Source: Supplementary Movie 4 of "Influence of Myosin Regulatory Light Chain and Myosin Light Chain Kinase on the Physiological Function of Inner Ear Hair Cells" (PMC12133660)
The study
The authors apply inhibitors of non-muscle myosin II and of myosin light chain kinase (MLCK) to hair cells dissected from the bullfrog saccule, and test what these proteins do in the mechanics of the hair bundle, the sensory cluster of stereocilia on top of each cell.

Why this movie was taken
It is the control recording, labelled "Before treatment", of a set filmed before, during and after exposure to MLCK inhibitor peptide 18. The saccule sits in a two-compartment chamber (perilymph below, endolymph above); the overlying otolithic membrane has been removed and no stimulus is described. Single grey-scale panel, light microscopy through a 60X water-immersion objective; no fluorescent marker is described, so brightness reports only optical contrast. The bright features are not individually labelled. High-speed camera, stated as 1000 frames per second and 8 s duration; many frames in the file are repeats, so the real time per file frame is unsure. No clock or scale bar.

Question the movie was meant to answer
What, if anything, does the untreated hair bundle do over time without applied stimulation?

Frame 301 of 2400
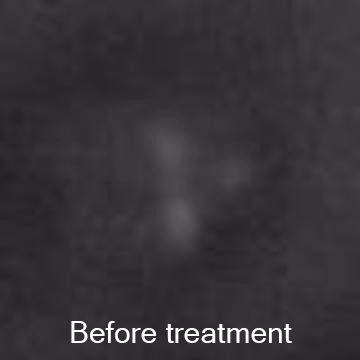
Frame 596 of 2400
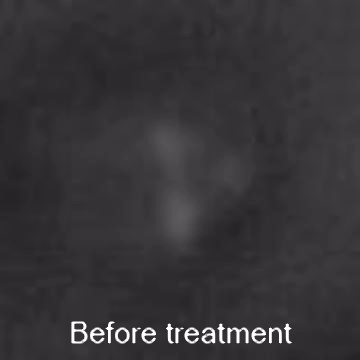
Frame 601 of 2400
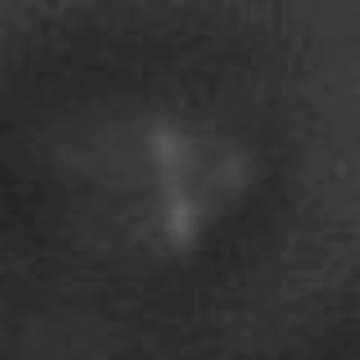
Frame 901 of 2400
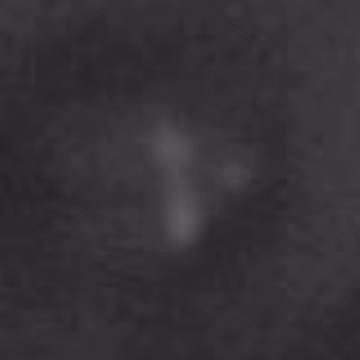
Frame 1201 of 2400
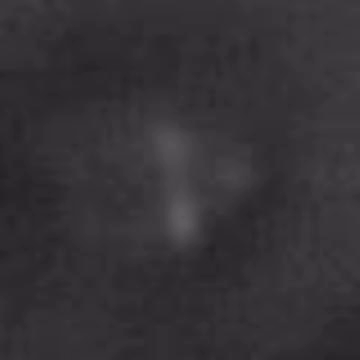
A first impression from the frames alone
A late forward jump is followed by a shortened forward phase, so the return keeps better time than the jump. This comes from my arithmetic on the phase boundaries listed in the notes, not from the sparse contact sheets. Over 31 cycles, back dwell and the next forward dwell are negatively correlated (r about -0.6). For example, back dwells of 64 and 60 frames precede forward dwells of 20, while 36 and 40 often precede 36. Forward dwell hardly predicts the following back dwell (r about -0.1). Return-to-return intervals vary less (SD about 6 frames) than onset-to-onset intervals (SD about 8), and successive onset intervals alternate long and short (serial r about -0.6). The notes treat timing variation as simple gating noise, which does not predict this asymmetry. In a simple slip-and-climb oscillator, waiting longer should let the motors climb further, so an equal or longer forward phase would be expected. Inference: a slow variable, perhaps calcium or motor state, may be reset at the return and run on regardless of when the channels open. Noise in detecting the onset would also create a negative correlation through the shared boundary. It would have to be much worse for onsets than for returns to explain the asymmetry.

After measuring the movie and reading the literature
Late hair-bundle jump, slightly shorter forward phase
In one untreated frog hair bundle out of four testable movies, a longer wait before the forward jump went with a somewhat shorter forward phase, but the return mostly followed the jump rather than its own clock, and neither chance nor a delayed-calcium motor model has been ruled out as the source.

The correlation is seen in 1 of 4 testable movies, in 31 cycles of one bundle. The tests it most needs, the full 1000 fps record and many bundles, cannot be run here. The repeat that could be run went against it: the other three movies give +0.15, -0.24 and -0.14, pooled -0.08 (CI -0.34 to 0.18).

A hair bundle left alone rocks: channels open and it jumps forward, motors slip, it snaps back, and the motors climb again. The reader noticed that a late jump was followed by a short forward phase, and inferred a hidden variable reset at each return.

The numbers in this movie hold up. Whole-bundle tracking gives r(back dwell, next forward dwell) -0.58 and r(forward, next back) +0.24, with adjacent return intervals less variable (1.42 samples) than onset intervals (2.06). Eleven of twelve filter and threshold settings agree. The obvious artefact is jitter in the shared boundary. Measuring each dwell from separate pixels kept the correlation in 16 of 16 threshold settings, and onset jitter is far too small; a step-fit version lost it in one of four splits. Independent-dwell surrogates reach it in 0.4%. Each half of the record alone is p 0.07.

The clock reading does not hold up. A clock running from the previous return predicts a slope near zero of return time on onset time; it is 0.72 (0.57-0.87) here and 1.02 in the other untreated bundle. Beyond adjacent cycles, onsets and returns wander equally.

Does known biology give it? In part. A standard gating-spring and motor model with little calcium lag gives almost none. With a longer lag it gives the sign and about the slope, and 6-12% of 31-cycle windows reach -0.5. But it almost never gives the other half, a neutral or positive link from forward dwell to next back dwell (0-1.4% of windows). So the reader's claim that simple climb-and-slip must give the opposite sign is too strong, yet my model is not a full explanation. Longer waits precede a higher early forward level, but this does not carry the effect and reverses in the other untreated bundle.

The cause is untested: brightness reports no calcium or motor state. Lagging feedback (about 45%) and chance in one record (about 40%) are nearly level.

The paper describes the oscillations. By its legend Fig. S4C plots this movie, but the image could not be opened in two attempts; Fig. 3E is a more irregular photodiode record. No passage read gives dwell statistics. The nearest paper opened maps onset intervals in this organ and finds a structureless cloud without stimulus. What is left as new is a modest, unrepeated dwell correlation in one bundle.

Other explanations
1) Chance, or a peculiarity of one short record, picked as the most striking of several correlations (about 40%). For: 3 of 3 other testable movies not significant, pooled -0.08; S1 positive; each half p 0.07. Against: p 0.001-0.02 in S4 with most detectors; independent-dwell surrogates reach it in 0.4%; S4 and S1 differ at p 0.02, which S3 and S6 do not confirm.
2) A clock reset at the return that runs on regardless of when channels open (reader's inference; about 4%). For: sign and adjacent-interval asymmetry. Against: predicts return-on-onset slope near 0; measured 0.72 (0.57-0.87) in S4, 1.02 in S1, and step-fit compensation only 13%.
3) Detection jitter at the shared onset (about 4%). Against: 16 of 16 cross-detector threshold tests and the surrogate. For: one of four step-fit splits lost the effect. Whole-bundle Brownian wobble at the foot of the jump is shared by all pixels and is not excluded.
4) Uneven time base from video decimation: no repeats in kept frames, but unevenness of up to one source frame cannot be tested here. About 2%. Remainder: an unmodelled asymmetric feedback.

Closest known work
Nearest: PMC5820366 (opened, passages), bullfrog saccular bundles, return maps of successive intervals between steep rising flanks. Same: organ, cycle-to-cycle interval analysis. Differs: the map is a structureless cloud without stimulus, open and closed dwells are not split, interval uncertainty about 15 ms. Left as new: only the split into back and forward dwell and its negative correlation, in one bundle.
PMC7613705 (opened, passages): waiting-time memory from a hidden motor in a hair-bundle model; simulation, no onset/return dwell correlation.
PMC3591416 (opened, passages): slow feedback and calcium after imposed deflection; driven bundles, seconds.
PMC5156917 (opened, passages): mode-locking, phase diffusion; no dwell correlation in the passages read.
PMC3080843 (opened, passages): slow feedbacks setting active and silent phases; deterministic model.
PMC4151351 (phase slips) not available.

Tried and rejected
Single thresholds or narrow hysteresis on the raw trace: spurious double crossings, mixed signs, r +0.62 to -0.63. Step-fit edges with a ±6-sample window overlap the neighbouring edge and squeeze F to SD 0.48; kept as a conservative check. Pre-jump trough as predictor of F: r 0.01 and -0.11. Early forward level as mediator: fails, and reverses in S1. First gating-spring scan, calcium lag 0-20 ms: median r(B,F) -0.01, lowest -0.19. A larger scan returned nothing, rerun smaller. Bulb alone too noisy (correlation 0.74).

